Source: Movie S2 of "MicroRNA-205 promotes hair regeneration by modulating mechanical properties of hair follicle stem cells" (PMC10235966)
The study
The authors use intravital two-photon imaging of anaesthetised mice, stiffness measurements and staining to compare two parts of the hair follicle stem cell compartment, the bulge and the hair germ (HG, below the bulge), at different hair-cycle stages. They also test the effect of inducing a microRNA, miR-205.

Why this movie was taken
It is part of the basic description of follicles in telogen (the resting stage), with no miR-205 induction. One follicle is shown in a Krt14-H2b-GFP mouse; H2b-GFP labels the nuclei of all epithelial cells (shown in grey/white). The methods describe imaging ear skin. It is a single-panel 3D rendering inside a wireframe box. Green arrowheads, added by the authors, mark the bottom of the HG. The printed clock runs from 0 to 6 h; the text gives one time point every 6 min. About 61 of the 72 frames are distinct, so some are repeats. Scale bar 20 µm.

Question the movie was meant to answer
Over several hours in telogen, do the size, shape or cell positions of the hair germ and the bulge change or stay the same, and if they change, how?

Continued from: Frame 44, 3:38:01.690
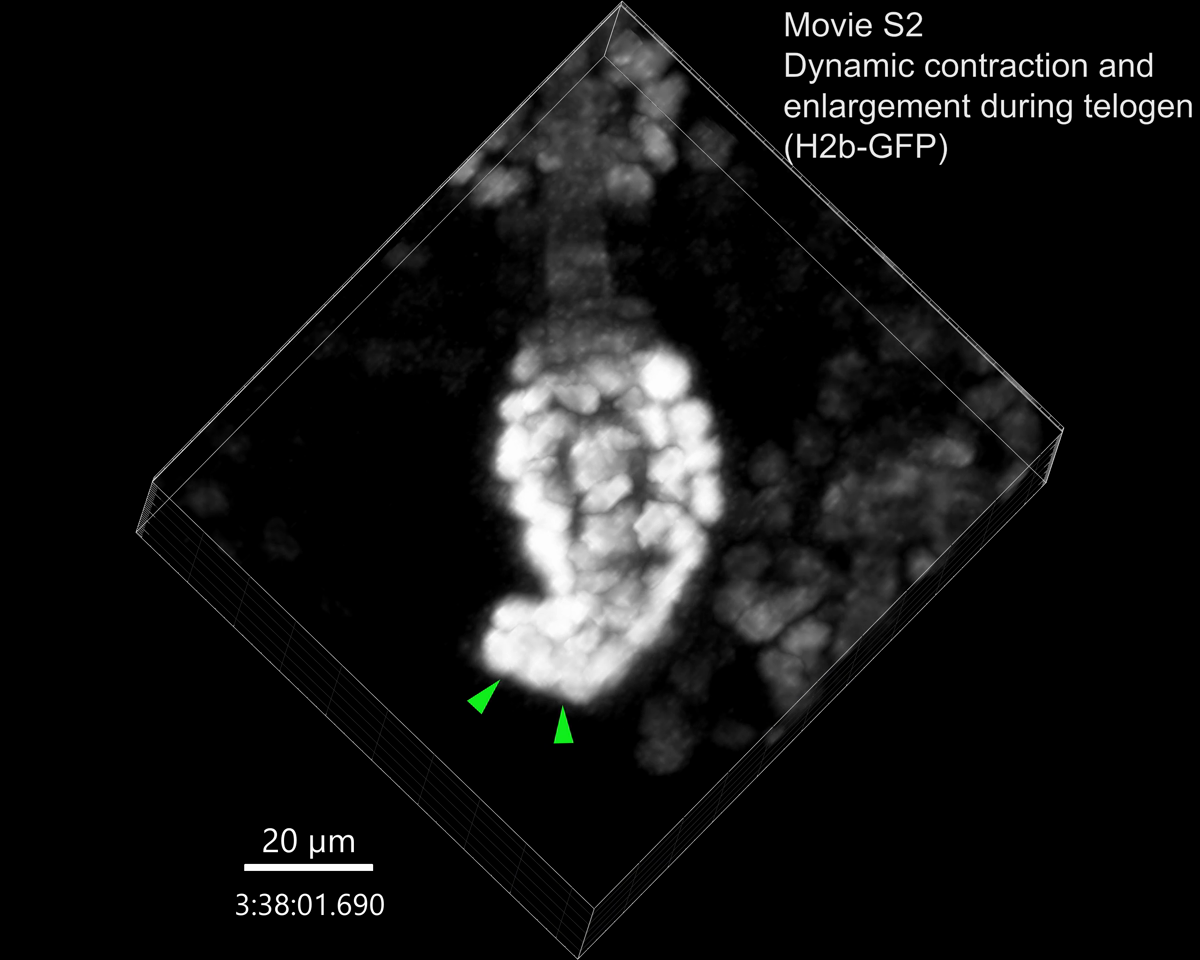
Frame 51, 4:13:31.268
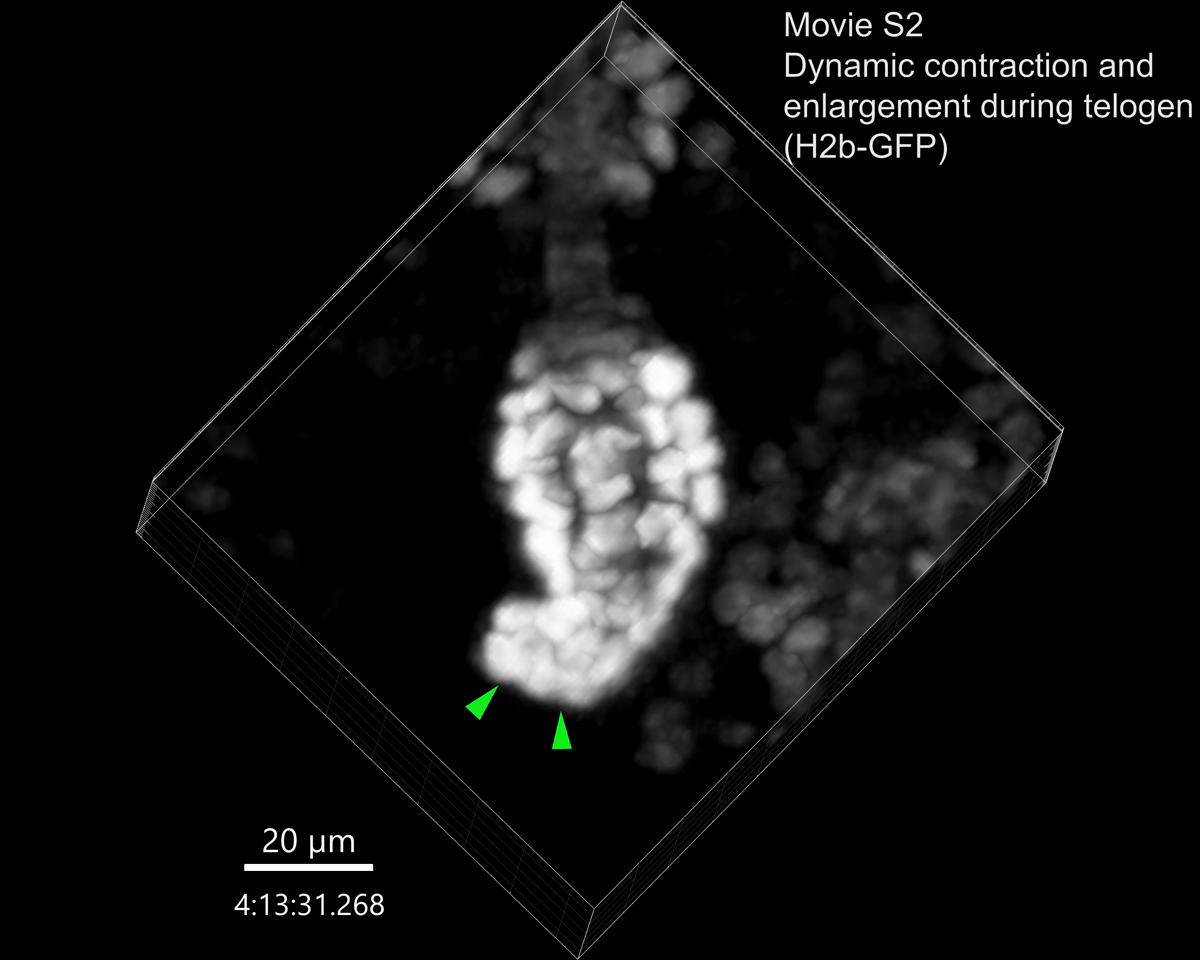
The hair germ (HG) extends outward a second time while the bulge holds its form. Measured against the bulge, it moves down by about 1 µm between 3 h 38 min and 4 h 08 min, well beyond drift, and passes the limit of its first extension by about 0.7 µm. A slight retreat may already have begun by 4 h 13 min. The lower HG again moves about twice as far as the cells next to the bulge, so the HG lengthens rather than sliding as a block. The underside recovers the ground lost under the sideways bulge, making the oblique tip blunter.

Two extensions separated by a partial contraction show that the HG is not simply drifting to a new resting length. Fluctuating HG-cell actomyosin, relaxing and then pulling, would give slow reversals of this kind; so would slow movement of the unlabelled papilla or dermal sheath. That the second extension goes farther hints that part of the first was retained, as in a tissue that yields as well as recoils.

HG nuclei become easier to tell apart, and the dark space low in the bulge opens slightly. Looser packing could do this, but the bright signal dims as well, so part of it is probably optical. I see no mitotic figure or neighbour exchange, so HG enlargement needs no new cells.

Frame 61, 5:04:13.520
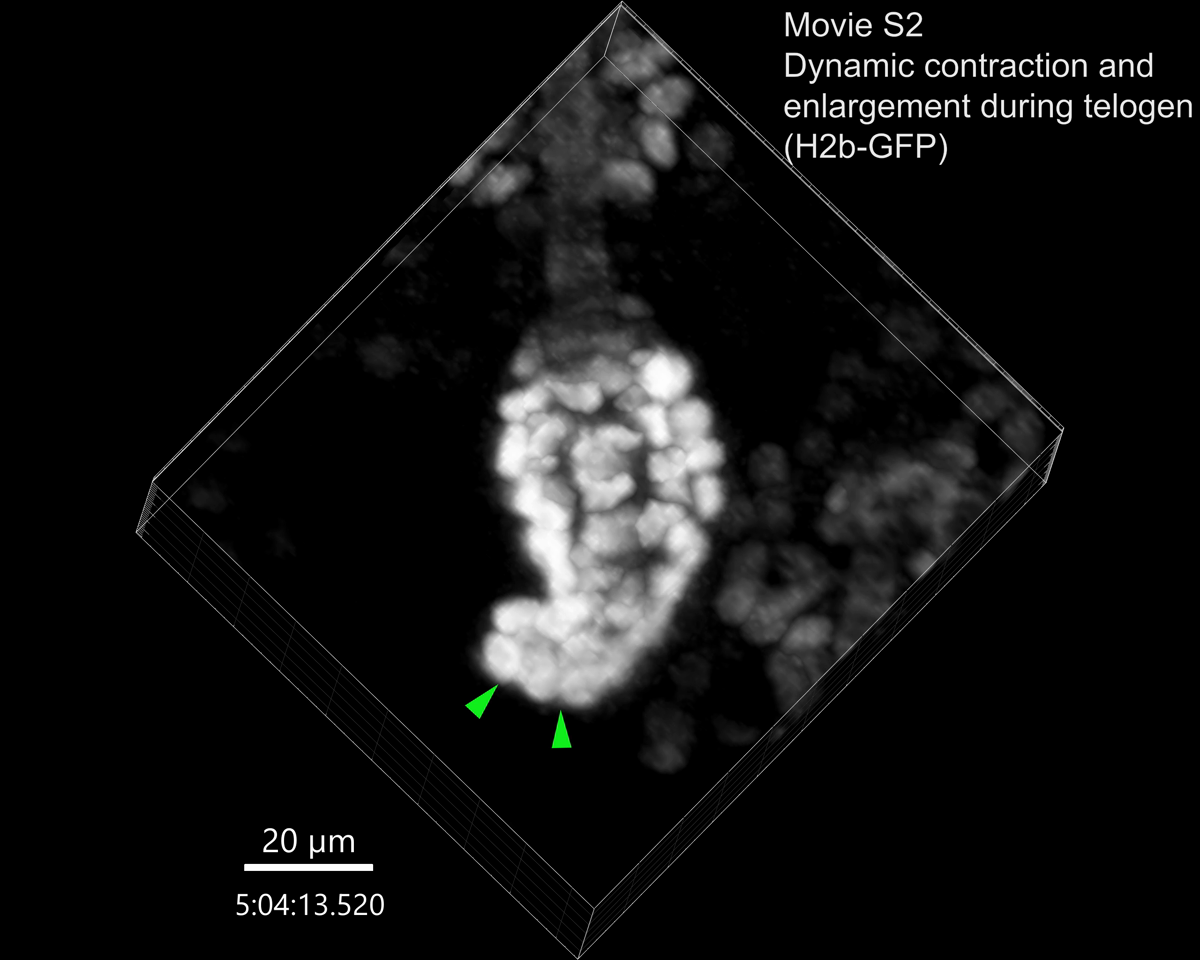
The hair germ (HG) draws in slightly and then extends a third time, to its farthest position so far, while the bulge wall stays in place. It retreats by about 0.3 µm to 4 h 29 min, then moves out by about 0.7 µm to a maximum near 4 h 55 min to 5 h. It now lies about 2.4 µm lower, relative to the bulge, than at 1 h 16 min, and its projected area is roughly a fifth larger. The small retreat is not far above measurement error, but the extension that follows is clear.

The HG is thus moving in and out irregularly, with this excursion faster and smaller than the previous one. Irregular timing fits local tension that rises and falls in a few HG cells, or fitful yielding of the tissue around them, better than a pacemaker such as breathing. Nuclei cannot show which.

Inside the HG, nuclei become easier to separate and the underside looks scalloped. As the HG extends, from about 4 h 39 min, one rounded nucleus stands out at the end of the sideways bulge. Looser packing or a slight turn of the HG could expose it, but bulge nuclei also sharpen, so better optical separation contributes. The nucleus keeps a smooth, rounded outline for some 25 min without splitting, which suggests interphase rather than mitosis. I see no neighbour exchange.

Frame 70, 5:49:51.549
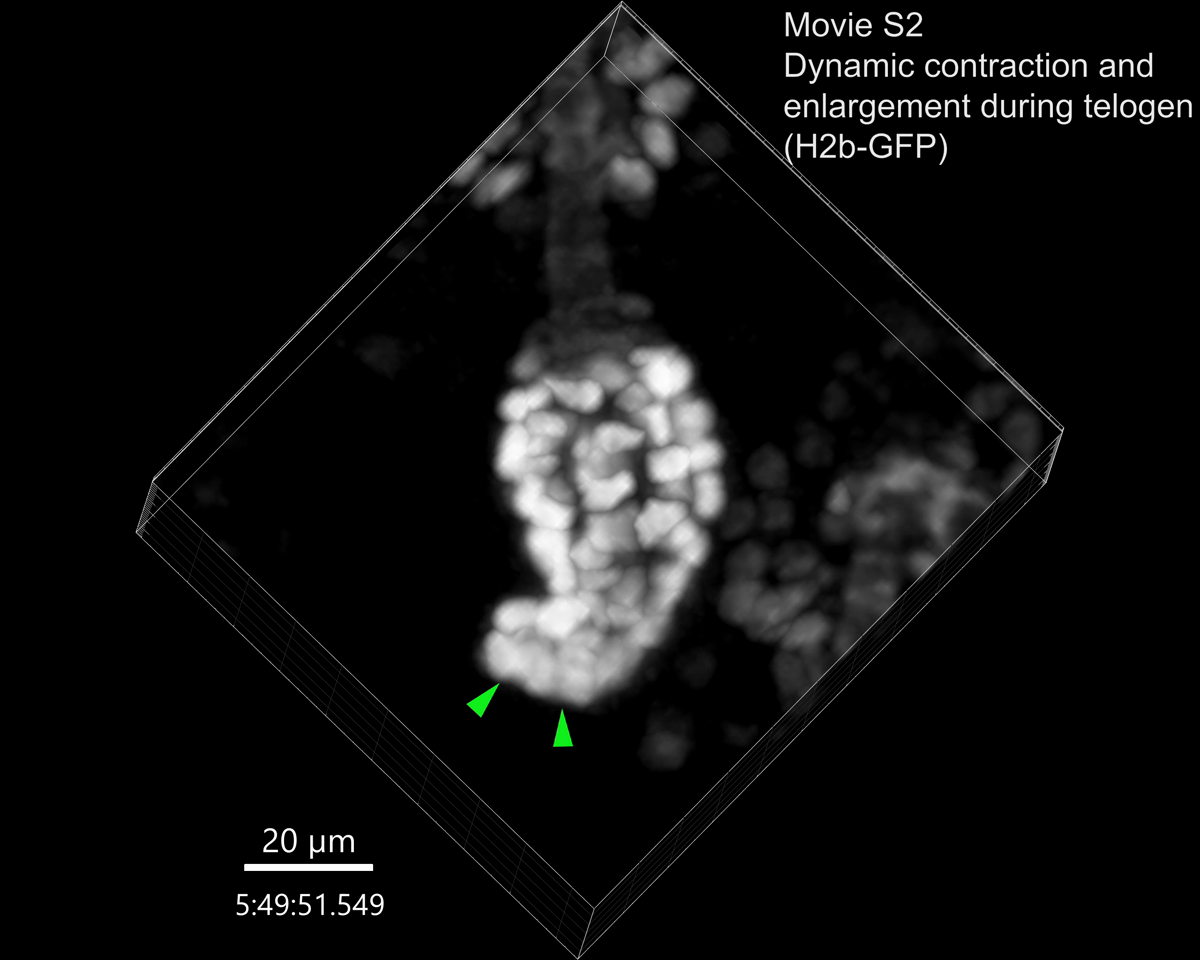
The hair germ (HG) contracts again, while the bulge keeps its width and the order of nuclei around its wall. From its farthest extension at about 5 h it draws in by about 0.8 µm, reaching its innermost point at about 5 h 45 min, then starts outward again by 5 h 50 min. This is the largest inward movement so far, and it shortens the lower HG much more than the part next to the bulge. The underside withdraws while the sideways bulge keeps its reach.

The rounded nucleus at the end of the sideways bulge blends back into the HG without dividing, as the HG shortens. Closer packing or a slight turn of the HG could hide it. However, gaps between bulge nuclei widen and the neighbouring follicle gradually shows different nuclei, so a slow shift in depth also contributes. I see no mitotic figure or neighbour exchange.

Over nearly 6 h, this resting follicle therefore shows a stable bulge and an HG that lengthens and shortens repeatedly by about 0.3 to 1.2 µm per movement, over roughly 20 to 60 min and without visible division, with a net extension remaining. That fits the authors' label of dynamic contraction and enlargement, though the movements are small. A softer or more contractile HG could account for it, but so could forces from the unlabelled papilla or dermal sheath, or a swing of the HG in depth.

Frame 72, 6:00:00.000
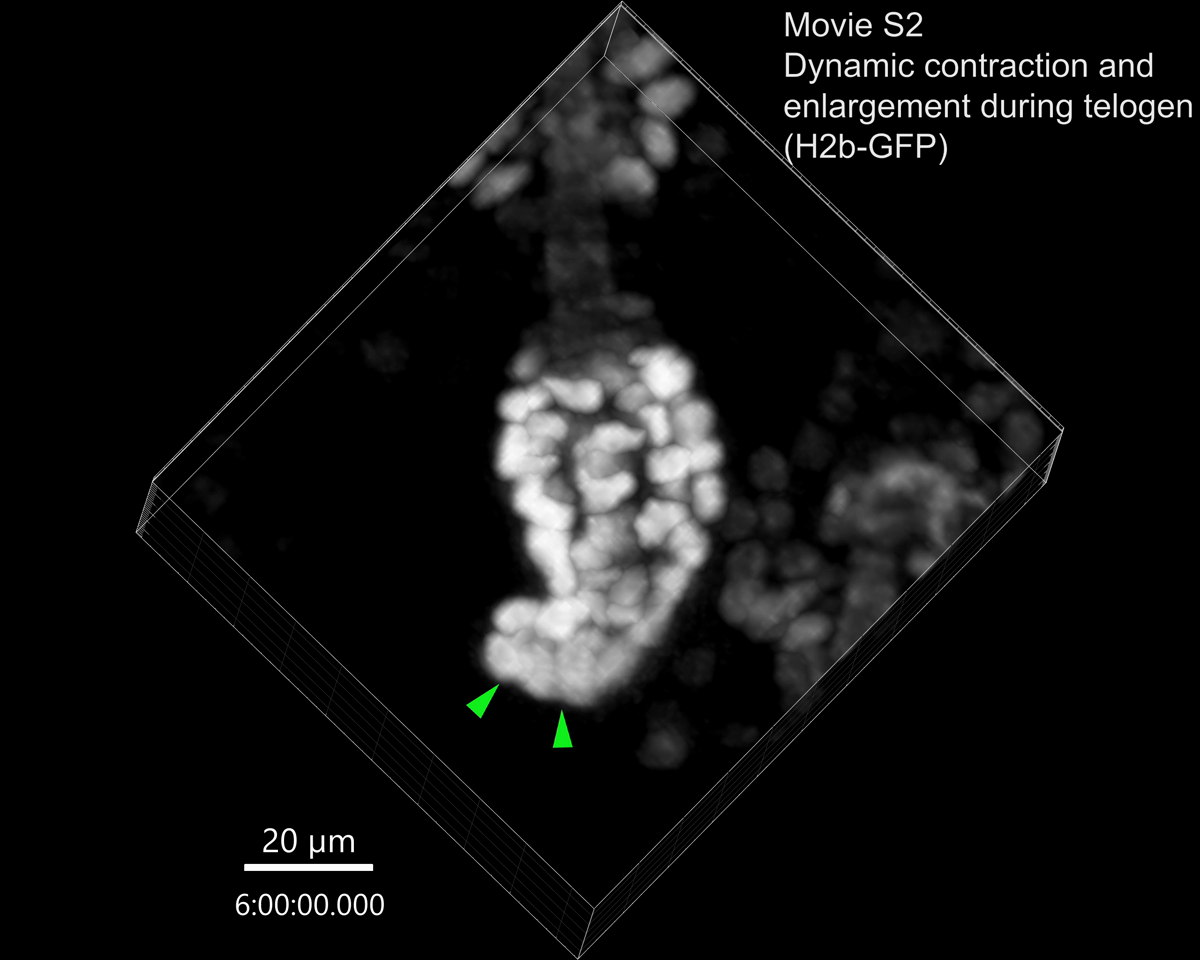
The hair germ (HG) is probably still easing outward as the recording ends. It moves less than 0.2 µm in these last 10 min, which alone would be close to measurement error, but this continues the turn that began at about 5 h 45 min and brings the total to about 0.4 µm. The bulge wall keeps its nuclei in the same order. I see no mitotic figure.

The HG therefore finishes about 2 µm farther from the bulge than at 1 h 16 min, but not at rest: it has reached this extended range by several unequal movements out and partly back. That fits slowly fluctuating tension or resistance around a lengthening HG better than one held force balance. Whether it would later return to its starting length cannot be known from 6 h.

The rounded nucleus at the end of the sideways bulge becomes somewhat more distinct again, still single, so its earlier blending was not a cell leaving or dividing. The lobed low-bulge nucleus also looks more sharply lobed, but nuclei in the neighbouring follicle change clarity too, so nuclear squeezing is not needed to explain it.

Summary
In telogen, a sleeve of quiescent bulge stem cells holds the resting hair, with a smaller cluster of primed hair germ (HG) progenitors beneath it. Junctions, cytoskeletal tension and basement membrane, known from other work, probably hold the two compartments together mechanically.

From 0:00 to about 1:36 both kept their form. The HG then lengthened and shortened repeatedly relative to the bulge: out by 1.2 µm to a peak near 2:25, back by 0.5 µm to 3:23, out by 1.2 µm to 4:08, back by about 0.3 µm to 4:29, out by 0.7 µm to about 5:00, back by 0.85 µm to 5:45, then out by 0.4 µm to 6:00. It ended about 2 µm farther from the bulge than it began. The lower HG moved two or more times as far as the cells next to the bulge, so it stretched and shortened rather than sliding as a block. The bulge kept its nuclear order and its width of about 34 µm, while the follicle drifted sideways by nearly 2 µm.

I saw no division or neighbour exchange in resolvable nuclei. The HG therefore probably deformed through changes in cell shape, spacing or volume, or was displaced by surrounding tissue.

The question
Largely answered for this follicle. The bulge keeps its size, shape and nuclear arrangement within what drift and focus allow. The HG changes: comparing 1:16, 2:27, 3:23, 4:08, 5:00 and 5:45 shows extension, partial contraction and renewed extension. At 5:00 its projected area is about a fifth larger than at 1:16, while that of the bulge differs by only 1 to 2%. The authors' arrowheads follow the same ups and downs, but they were placed on the HG, so they are not independent landmarks.

The movements are irregular rather than rhythmic, small, and far slower than a heartbeat or breathing. In the authors' other telogen movie with this label, the HG instead retracts steadily by about 2 µm over nearly 4 h, so behaviour differs between resting follicles. Bulge nuclei do not share the HG's movement, so drift or tilt of the whole follicle is unlikely; the HG swinging in depth about the narrowing remains possible. One follicle, crowded HG nuclei and no membrane or force marker leave true volume and the source of force unknown.

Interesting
1. The HG projects to one side throughout, and during the contraction before 3:23 its underside withdrew mainly on that side. This could reflect an off-centre papilla, uneven dermal support or tension confined to some HG cells. I am confident of the asymmetry in this view, not its cause. Imaging labelled papilla, dermal sheath and basement membrane together, with a myosin reporter in the HG, would test it.

2. A low-bulge nucleus looks lobed at 0:00 and again at 6:00. It could be persistently deformed by neighbours or cytoskeletal tension, or be overlapping nuclei. My confidence is low, because its outline varied with image clarity. Lamin and membrane labels at higher resolution, followed by local laser release of tension, would distinguish these.

3. Bulge and HG nuclei are much brighter than those in the upper follicle, a contrast between bulge and upper follicle that recurs in the authors' other H2b-GFP movies of a telogen and an early anagen follicle. Stronger Krt14 promoter activity, or stable H2b-GFP accumulating in rarely dividing cells, could explain this. Depth and optics could contribute. Sections stained for Krt14, compared with a doxycycline-controlled H2b-GFP pulse-chase, would separate promoter activity from label retention.

